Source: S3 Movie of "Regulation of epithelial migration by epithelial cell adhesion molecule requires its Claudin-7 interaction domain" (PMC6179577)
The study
The authors lower or raise the level of EpCAM, a cell-surface glycoprotein, in MDCK type II dog kidney epithelial cells, and test what this does to cell spreading, ERK and myosin activity, and migration of the cell sheet.

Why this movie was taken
It compares parental MDCK cells with MhE16, a stable MDCK line that overexpresses human EpCAM. Cells were plated at confluent density in separate wells of a culture insert. After 24 h the insert was removed, leaving a cell-free gap about 500 µm wide between sheets. Phase contrast, 10x objective, no fluorescent marker. The field shows the full gap with a sheet edge on each side; probably one line on each side, but there are no labels and the paper does not say which side is which. One frame every 10 min; the first frame is about 30 min after insert removal and is called 0 h. 105 frames, about 17 h if none were skipped. No scale bar.

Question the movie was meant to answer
Does raising EpCAM change how an epithelial sheet moves into a gap, compared with parental MDCK cells?

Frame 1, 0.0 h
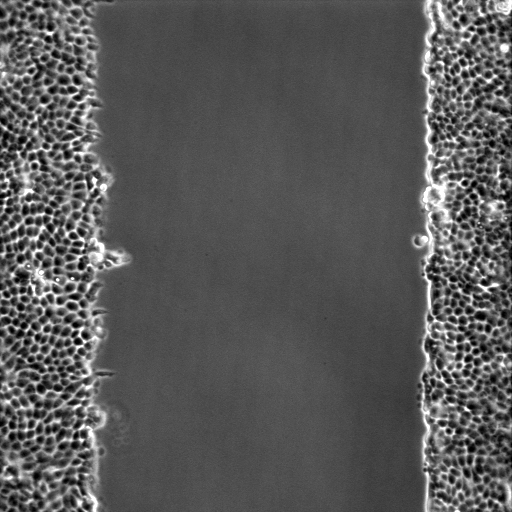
Two MDCK epithelial sheets face each other across bare substrate, each held together by E-cadherin junctions coupled to actomyosin. In MDCK sheets generally, a free edge lets border cells polarise, extend Rac-driven lamellipodia and pull followers through those junctions, while ERK activity spreads back from the edge and coordinates movement; contractile actin cables along the margin can restrain it. EpCAM has been linked to both ERK and myosin control, so the experiment asks whether extra EpCAM changes how readily a packed sheet spreads and advances.

About 30 min after release, the sheets already differ. In one, border cells have begun to protrude: its margin is ragged, thin flat extensions and a few spikes reach onto the substrate, some cells behind are elongated toward the gap, and one small group projects as a tongue beside rounded, probably dying or loosely attached cells. The opposite sheet remains compact, its smaller, crowded cells ending in a smooth margin with a strong phase halo, which suggests a tall, steep border that has barely spread. The smooth-edged line may be more contractile or just slower to respond, but its higher density could also contribute. Edge shape alone cannot identify MhE16.

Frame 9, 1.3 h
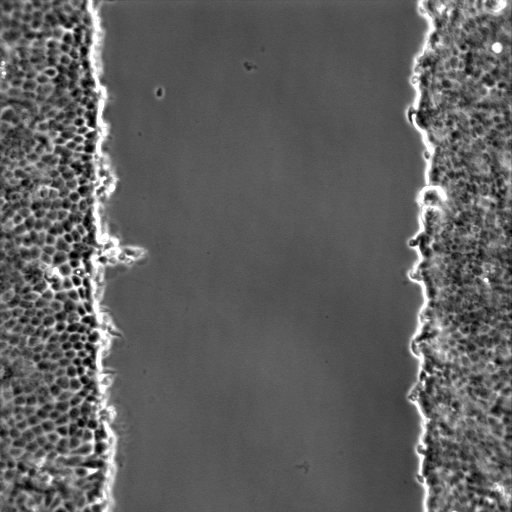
Both sheets have left their waiting state and are advancing, at nearly equal speed. Taking the gap as 500 µm, it narrows by about 25 µm, roughly 9 µm per hour from each side. MDCK II borders generally pause for 30–45 min after release before leader cells emerge (PMC6110746), so that pause is probably over.

In the ragged-edged sheet, followers move faster than their border: cells about 60 µm behind it travel some 25–30 µm toward the gap, while the margin gains about 5–25 µm. Cell bodies therefore crowd up behind the earlier protrusions. One spike's tip stays put while the margin behind it creeps forward, as if it were an anchored process; the tongue extends by about 25 µm.

The opposite sheet's smooth border has become scalloped, with small bulges advancing up to 20 µm while stretches between lag at 2–8 µm. Local protrusion at a few border cells, restrained between them by tension, could produce this, though actomyosin is not visible here. Its followers also slightly outpace the border.

The ragged margin now carries a strong halo too, probably from a taller border as cells pile up behind it. Outlines fade inside both sheets; thickening is possible, but so is focus drift. Neither sheet is clearly faster yet.

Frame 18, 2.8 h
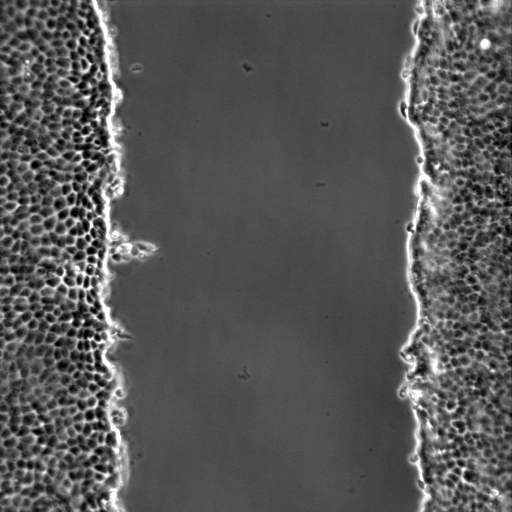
Both sheets keep advancing along most of their length, but no longer equally: taking the gap as 500 µm at release, it narrows by roughly 26 µm, about 17 µm from the ragged sheet and 10 µm from the opposite one. The ragged sheet speeds up slightly while the other slows. One field and one interval are too little to credit this to EpCAM.

In the ragged sheet, cells behind the border move faster than the border itself. Cells about 80–130 µm back travel some 25–30 µm toward the gap, and bright spots riding on them about 35 µm, while the nearby margin gains 10–25 µm; its front rows remain small and packed. Followers are probably crowding against a tall border that spreads reluctantly, perhaps held by marginal actomyosin. In the opposite sheet, followers move only about as far as their border.

In the scalloped sheet, several small bulges merge into a broader front and a folded loop at the margin flattens, as if border cells now pull together; two bulges persist.

Sharper outlines return in the ragged sheet within about 20 min, so focus explains much of the earlier fading. The spike's tip also advances now, so it was not permanently anchored.

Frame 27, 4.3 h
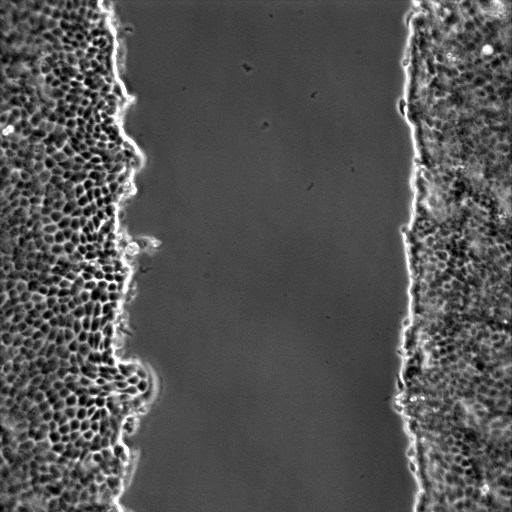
The ragged sheet has switched from crowding behind its border to breaking through it at two sites, and it now leads more clearly. At the stronger one, border cells first spread a broad, thin lamella, then larger, elongated followers stream in behind it, forming a multicellular lobe that gains roughly 60 µm, against 5–20 µm along much of the margin. A second lobe gains about 40 µm. Rac-driven traction at the front, transmitted through junctions, probably draws followers forward, while pressure from the packed rows may help push them; neither is measured here.

The early tongue and spike hardly extend as the margin catches up, so these early projections did not become the fingers.

The opposite sheet mainly straightens: recessed stretches gain about 10–20 µm while its bulges barely move. A tense, well-coupled border would even out this way, though actomyosin is unseen. The two lines' behaviours are diverging, but density and unknown identity still prevent crediting EpCAM.

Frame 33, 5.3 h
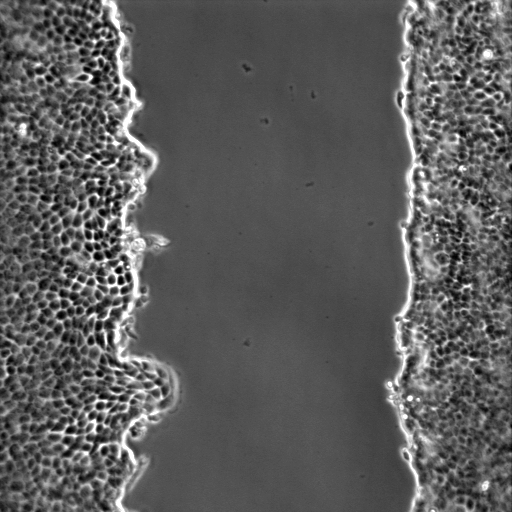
The ragged sheet is now sustaining its breakthroughs as flows of cells. Its stronger lobe gains about 30 µm in an hour and stays packed with elongated cells behind a thin leading lamella, while the margin at its base moves much less. Followers up to about 150 µm behind the tip travel 25–33 µm, so they keep pace with the leading cells, probably through junctional coupling. The second lobe gains about 20 µm; cells behind it stretch toward its base around 4.8–5.0 h, then look less elongated.

Movement also reaches deep into this sheet. Away from the stronger lobe, cells 100–170 µm behind the border move about 10–16 µm toward the gap, close to the margin's own gain. Followers therefore no longer outrun the border as they did earlier; this part of the sheet moves almost as a block, and little new crowding is being added. A bright body riding on the deep cells travels about 20 µm, farther than most cells around it, so it is probably sliding over them.

Deep cells in the opposite sheet shift only about 0–5 µm. Its border gains 0–6 µm in most places, but one stretch bulges by 10–15 µm, weakening my earlier reading that border tension was evening it out.

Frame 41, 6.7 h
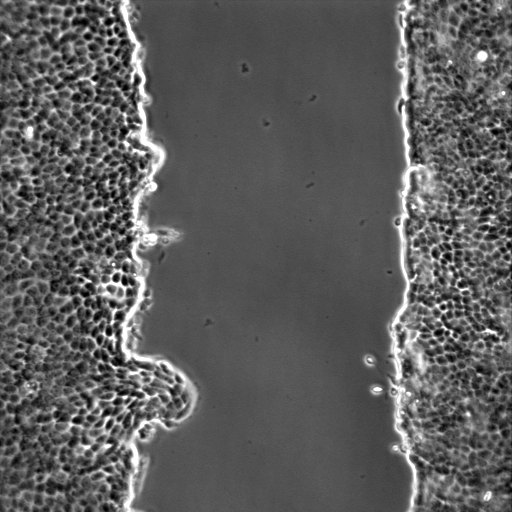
The ragged sheet is now moving more as a whole front, with less of its advance confined to the fingers. The recessed margin around its second lobe gains roughly 20–30 µm while that lobe's tip gains only about 10 µm, so neighbours are absorbing it. Border cells beside a finger have probably begun generating their own traction, though junctional tension could also drag them forward.

The stronger lobe still gains about 30 µm, more slowly than before. Its cells remain elongated, its head bends and broadens beyond its base, and followers up to 150 µm back travel 27–31 µm, showing a supply of cells through a narrow neck. Cells farther behind it gain about 20 µm, slowing after about 6 h.

Elsewhere, cells at all depths tracked move about 11–18 µm toward the gap, much like the margin. The sheet there translates almost as a block, which neither pure crowding from behind nor stretching by border cells alone would produce.

The opposite sheet gains only about 0–13 µm. Two bright, poorly spread bodies leave its border, one apparently trailing a thin tether. They could be weakly adherent or dying cells, and the sheet does not follow them.

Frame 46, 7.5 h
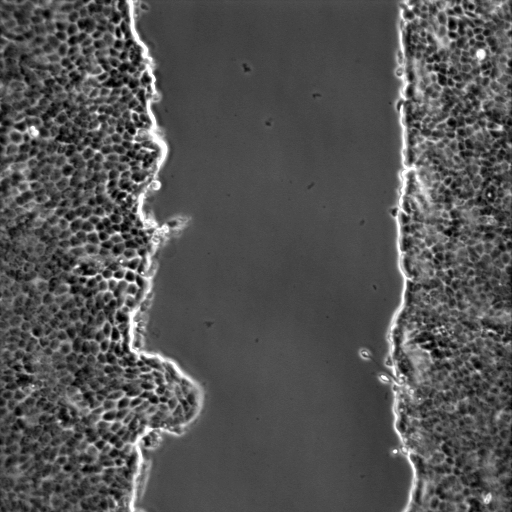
The ragged sheet's border keeps moving while cells deep inside it slow sharply. Cells 150–200 µm behind the margin gain only about 0–9 µm, and nearly none behind the recess beside the stronger lobe, where front cells gain about 16 µm. The front of the sheet is therefore being stretched away from its interior, as traction by border cells would do; the earlier inflow is fading. In MDCK sheets, forces are correlated over about 170 µm (PMC6110746), so the deepest cells may lie beyond the border's effective pull.

The front is also levelling. The stronger lobe gains only about 10 µm, down from 30 µm, while its neck widens and its cells look less elongated. Traction at its tip has probably weakened, or followers are spreading sideways into the base. Around the second lobe, the margin gains roughly 10–20 µm against about 5 µm at its tip. A fast stretch, about 20 µm, is beside the old tongue, which is carried along and swings sideways.

The opposite sheet gains only about 3–10 µm. One of its two bright bodies moves back toward the border while the other drifts out on a now clear tether, so at least the first had not simply detached. The ragged sheet still leads, but its identity remains unknown.

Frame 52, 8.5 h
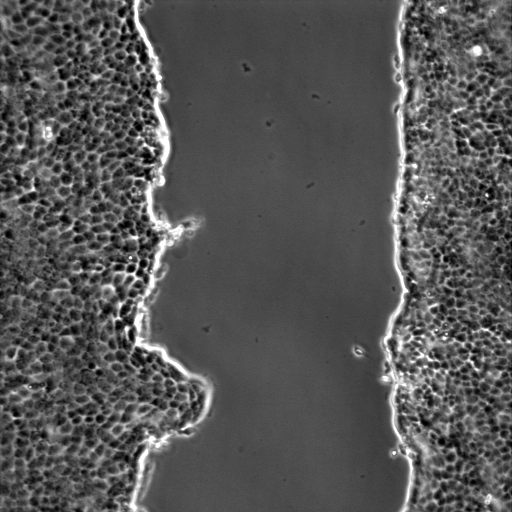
The ragged sheet advances as a broad front while its deep cells stand almost still. Cells more than about 150 µm behind the margin gain only 0–4 µm, while front rows gain about 8–17 µm. The border is now stretching the tissue behind it rather than being pushed, and cells there are probably gaining area. The bright body deep behind the second lobe travels about 20 µm toward the gap, mostly after 8.0 h, but the cells around it move about 3 µm. It therefore slides over the sheet and does not report follower movement.

The stronger lobe gains about 15 µm, so it has not stalled, and followers up to about 180 µm behind its tip gain 12–17 µm. Its neck widens further and its cells look rounder and less aligned, so followers probably now fill its flanks as well as its tip. The second lobe's tip gains under 5 µm as it levels out; the old tongue is carried forward about 20 µm.

The opposite sheet gains only 0–10 µm. Its outlines sharpen within about 10 min, which suggests focus rather than spreading. One of its two bright cells, back at the border, flattens against it, so it has probably re-adhered; the other stays out on its tether.

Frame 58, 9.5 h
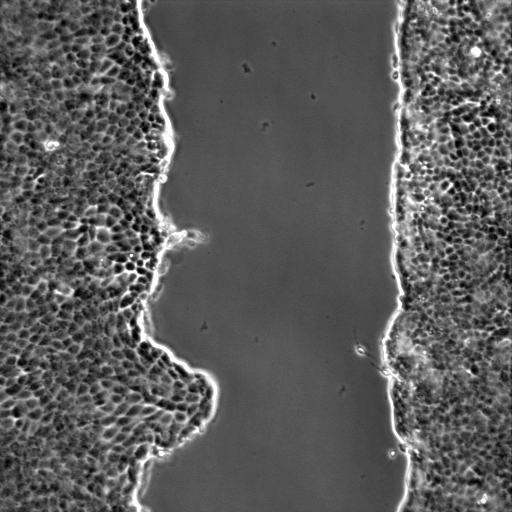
The ragged sheet slows as its interior stays at rest. Its margin outside the stronger lobe falls from about 9 to about 6 µm per hour, gaining roughly 5–12 µm, and the stronger lobe's tip slows too, to about 10 µm. Cells deep in the sheet move no more than about 0–5 µm toward the gap. Front cells probably cannot keep extending a tissue whose interior does not follow, so resistance from stationary followers could explain the slowing.

The bright body deep behind the second lobe slides about 20 µm along the border toward the stronger lobe, while most cells around it shift under 5 µm, so it is only loosely attached. The old tongue pivots the same way, but a spot on the packed cells between the lobes stays almost still.

In the stronger lobe, cells lengthen again toward its tip from about 9.0 h, so my reading of progressive loss of alignment was too simple; stretch seems to come and go, perhaps with pulses of traction. Its followers still move with it.

The opposite sheet gains about 2–9 µm, so the speed difference narrows. Its tethered body now holds long thin processes, one reaching the border, suggesting a living, attached cell rather than a dying one.

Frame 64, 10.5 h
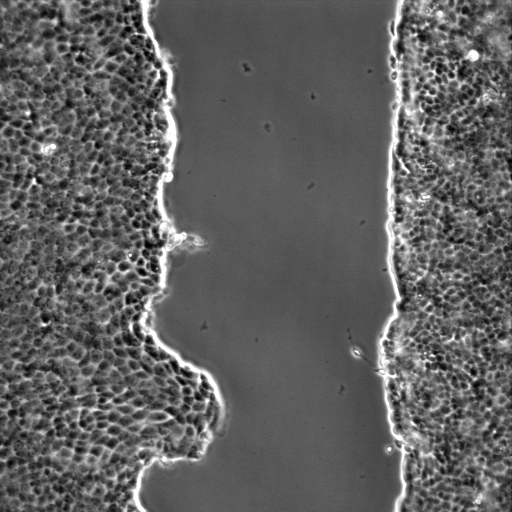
The stronger lobe of the ragged sheet now widens on one flank more than it lengthens. Its tip gains about 10 µm, while its previously slanted flank swings outward roughly 30–40 µm into a blunt shoulder, with thin lamella at the tip nearby. Border cells there have probably joined the traction, drawing on followers that remain elongated toward the gap. The margin just beyond that flank scarcely moves, so the lobe overhangs a restrained base.

In the recess on its other side, front cells now lie lengthwise along the concave edge. Tension along the border, perhaps from actomyosin, could align them, though crowding could too.

The sheet's interior remains at rest: away from the lobe, cells more than about 150 µm behind the border move less than 5 µm, some of them slightly backward. Between the lobes, the margin gains about 10 µm past a nearly stationary spot, favouring spreading of front cells over a push from behind here.

The opposite sheet gains 0–10 µm, close to the ragged sheet outside its lobe; its tethered cell stays attached.

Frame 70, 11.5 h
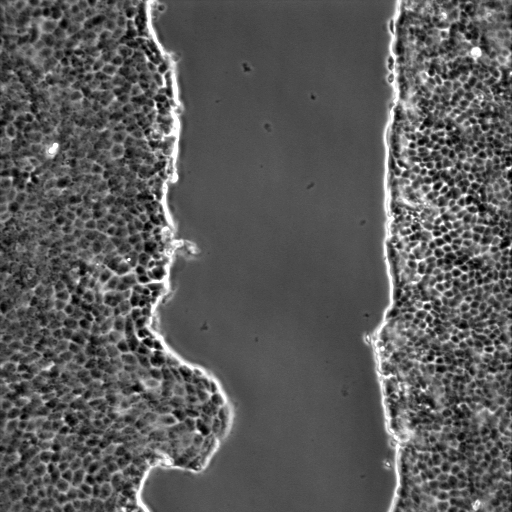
Cells are again flowing into the ragged sheet's stronger lobe from behind. Its tip gains about 15 µm, cells 180–230 µm behind the tip travel about 16–19 µm, and those between gain 11–12 µm, so the column is being resupplied. Its overhanging flank spreads sideways by roughly 10–25 µm, and a lens-shaped follower nearly keeps pace with the tip, consistent with intact junctional coupling. The cells look less aligned by the end, as renewed supply would allow; fading outlines make that uncertain. Away from the lobe, deep cells stay still or drift slightly backward.

The adjoining recess gains only about 5–10 µm, while front cells remain lengthwise along it. In epithelia generally, concave edges tend to move by purse-string tension and convex ones by crawling (PMC12527913); tension here could draw the recess forward, but lamellipodia may contribute. The old tongue swings along the border and its tip drops back about 10 µm, so it is not leading.

The opposite sheet gains roughly 4–12 µm, matching the ragged margin outside its lobe. Its sharper outlines, probably a focus change, show small cells still tightly packed. Its tethered cell moves along the border, mostly from 11.0 to 11.2 h, then meets the advancing bulge. Continued attachment and its own motility could explain this return.

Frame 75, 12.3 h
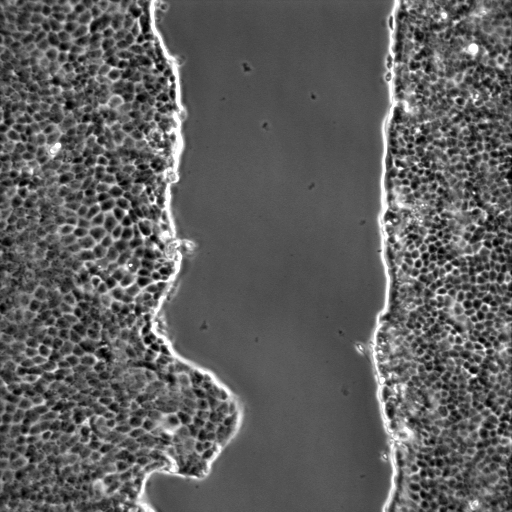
The stronger lobe still leads the ragged sheet, and its whole column of followers moves with it. Its tip gains about 12 µm; cells 45–140 µm behind gain about 9–11 µm, and those 180–230 µm behind about 11–12 µm, so a push or supply from behind accompanies any pull at the tip. The lens-shaped follower, if it is the same cell, advances only about 5 µm, so individual cells can slip within the column. The overhanging flank spreads roughly 10 µm sideways.

Movement is also returning to the rest of the sheet: cells at middle depth gain about 5–9 µm, and behind the old tongue they drift along the border toward the recess as well. The recess itself gains only about 3–10 µm, so any purse-string there closes it slowly, or adhesion and crowding resist it. The margin at the old tongue's base gains about 10 µm as its tip draws back, so the sheet may be absorbing it. Larger polygonal cells become clear behind it, partly through refocusing.

The opposite sheet gains about 2–8 µm, with more where it fills the shoulder beside its bulge. Bright-edged loops appear behind its border at two shoulders, possibly folds where tissue piles up. Its tethered cell moves out again, a thin process reaching into the gap, so meeting the bulge did not reincorporate it.

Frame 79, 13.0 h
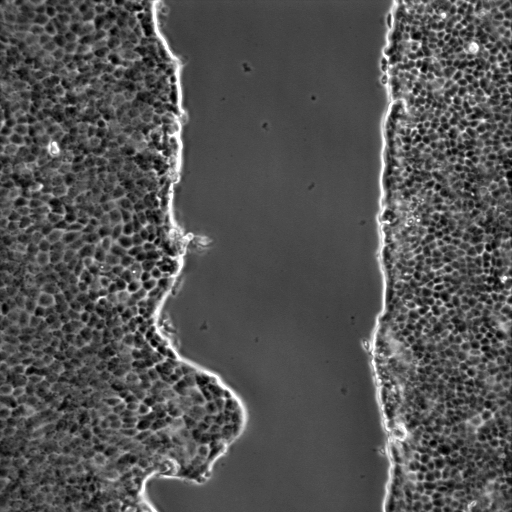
Deep cells in the ragged sheet are moving toward the gap again, at least as fast as its border. Cells 100–220 µm behind the margin gain about 5–9 µm, while the margin outside the stronger lobe gains roughly 3–6 µm, so inflow has resumed after the long rest. The bright body hardly shifts as these cells pass beneath it, again showing that it does not follow them. Pulls from the border that reach the interior only slowly could produce such a delayed restart; MDCK sheets are known to speed up and slow down in waves that spread back from the front (PMC5990758).

The stronger lobe eases slightly: its tip gains about 8 µm, with followers in step, and its flank about 5 µm. The old tongue reverses, reaching about 25 µm back into the gap while its base gains only about 5 µm. It probably re-extends its own protrusions, so my reading that the sheet was absorbing it was premature. Behind it, some cells lengthen along the border around 12.7–12.8 h as they drift toward both gap and recess, perhaps under local shear.

The recess gains about 3–10 µm. Thin, spiky protrusions show beyond its edge, so traction probably helps any purse-string there.

The opposite sheet gains about 2–6 µm, and its tethered cell returns toward the border, which fits continued attachment.

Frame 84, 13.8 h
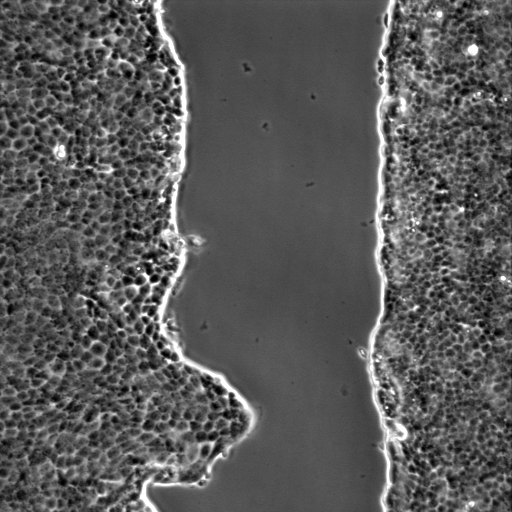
The ragged sheet's stronger lobe sharpens as its advance concentrates at the tip. The tip gains roughly 10–15 µm and changes from blunt to wedge-shaped. The shoulder beside it hardly moves, while the underside of the overhang spreads about 12 µm along the border. A few border cells probably dominate traction at the tip. Cells 45–140 µm behind it gain only about 8 µm, but those farther back gain 11–16 µm, so cells are gathering in the middle of the column as well as being drawn forward.

Inflow from the rest of the sheet is strong: its deep cells gain about 9–12 µm, outrunning a border that gains about 5–9 µm. Followers are probably compressing toward the edge again, as in the first hours. Cells behind the old tongue look less elongated along the border, as if local strain relaxed, though focus changed too. The tongue's tip retracts about 15 µm, continuing its reach-and-withdraw cycle.

The opposite sheet gains about 2–8 µm, more where it fills the shoulder beside its upper notch, and its deep cells barely move. Its tethered cell slides along the border and slightly outward, still attached.

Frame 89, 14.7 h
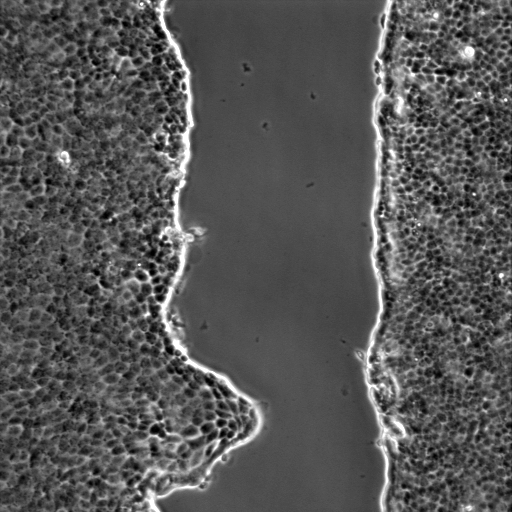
The ragged sheet keeps its tip-led advance while filling in the notch beneath the overhang. The stronger lobe's tip gains about 10 µm and its overhanging flank moves little, but the margin in the notch where that flank meets the base advances roughly 10–20 µm. Tension around a tight concave edge could pull it outward, or border cells there may have begun crawling. From about 14.2 h, cells behind the flank appear drawn out parallel to it toward the tip, as tip traction would produce; sharper focus helps reveal them.

The rest of this margin gains about 0–12 µm, and the old tongue swings along the border, away from the recess.

Deep cells still gain about 5–7 µm, now similar to the margin, so the surge of inflow is easing. The bright body riding on them also moves about 7 µm, but its two rounded parts rotate; it is probably a loose pair of cells, which fits its sliding.

The opposite sheet gains about 2–10 µm, nearly matching the ragged sheet outside its lobe, though its cells remain small and packed. Its tethered cell advances with the border.

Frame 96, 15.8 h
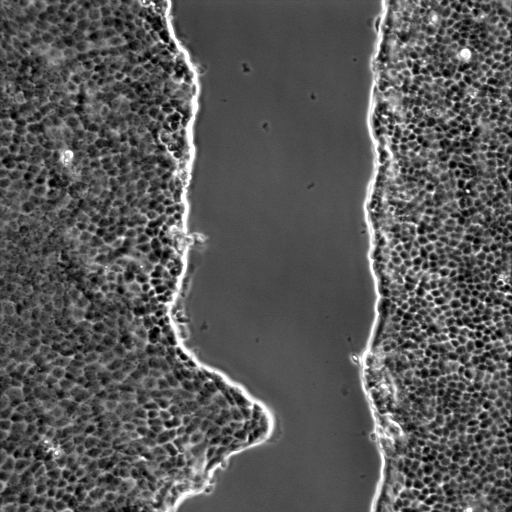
The ragged sheet closes the notch beneath its overhang while the stronger lobe keeps leading. The tip gains about 15–20 µm, slowing after roughly 15.3 h, but the deepest part of the notch advances perhaps 40–50 µm, mostly after 15.0 h, leaving a slanted flank. Such fast filling of a tight concave edge fits tension along it, as I suggested at 14.7 h, but crawling border cells and followers entering from the widened base could also contribute.

Cells inside the lobe now look smaller and more polygonal, though those beside the tip remain elongated. Strain may have relaxed as the base broadened; focus also changed. Further back, a cell becomes conspicuous around 15.3 h as a bright-rimmed body, then as bright fragments, probably a dying cell being extruded; the sheet stays continuous around it.

The ragged margin elsewhere gains about 2–15 µm and the opposite sheet about 4–12 µm, so outside the lobe the two lines still advance similarly. The opposite sheet's tethered cell keeps ahead of its border.

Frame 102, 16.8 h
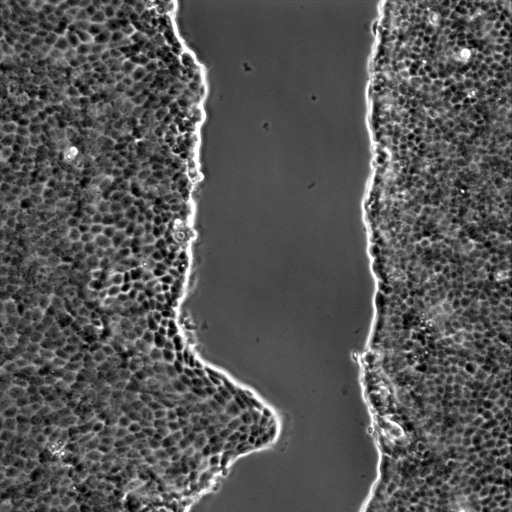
The ragged sheet now advances more evenly, and its stronger lobe is becoming a broad wedge. The lobe's tip gains about 10 µm, but its base beyond the former notch gains about 25–30 µm, so the base is catching up. Cells line up along the lobe's recess-facing edge, while many inside look polygonal. Border tension could align the edge cells while follower strain relaxes, though neither force is visible here.

Elsewhere this margin gains roughly 10–20 µm. Front rows gain about 8–9 µm but cells deeper in the sheet only about 0–5 µm, and a small spot on the packed front rows moves only about half as far as the margin nearby, favouring spreading near the edge over a push from behind. Cells there become sharply outlined from about 16.3 h, probably through focus or thickness changes. The old tongue withdraws late, mostly after 16.7 h, as the margin advances beneath it.

The opposite sheet gains about 3–10 µm, more at one end, so the ragged sheet pulls ahead again. Its border closes on the nearly stationary tethered cell. The gap remains open, and without line identities this difference cannot be assigned to EpCAM.

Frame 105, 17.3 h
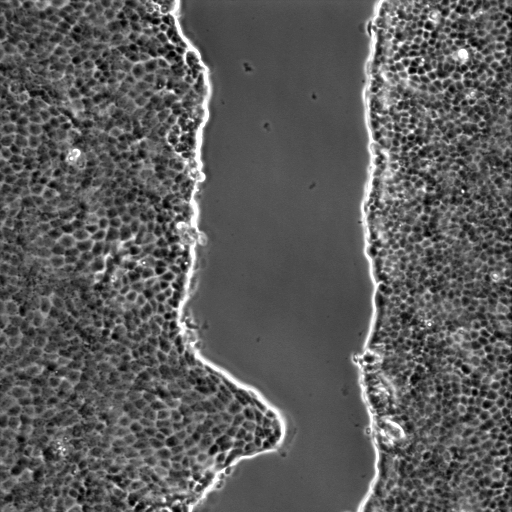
The recording ends with both sheets still migrating, the ragged one well ahead in total ground gained though only modestly faster now. Over this half hour its stronger lobe gains about 5–10 µm at the tip and roughly 10 µm at its lower base, while the margin elsewhere gains about 4–8 µm. A faint, thin lamella reaches beyond the tip, so protrusive traction probably continues there. The lobe's recess-facing edge stays taut-looking with aligned border cells, as border tension would produce.

The old tongue, withdrawn at 16.8 h, pushes out a rounded, translucent protrusion by 17.3 h. Its cells are probably still alive and cycling between reaching and withdrawing, though a bleb from a poorly attached or dying cell would look similar; the sheet does not follow. Bright seams sharpen between some followers, perhaps local thickening or loosened contact, though focus also shifts.

The opposite sheet gains about 0–6 µm, its cells still small and packed. The gap stays open, narrowed most by the lobe. This movie shows different migration modes, but line identity and density prevent assigning them to EpCAM.

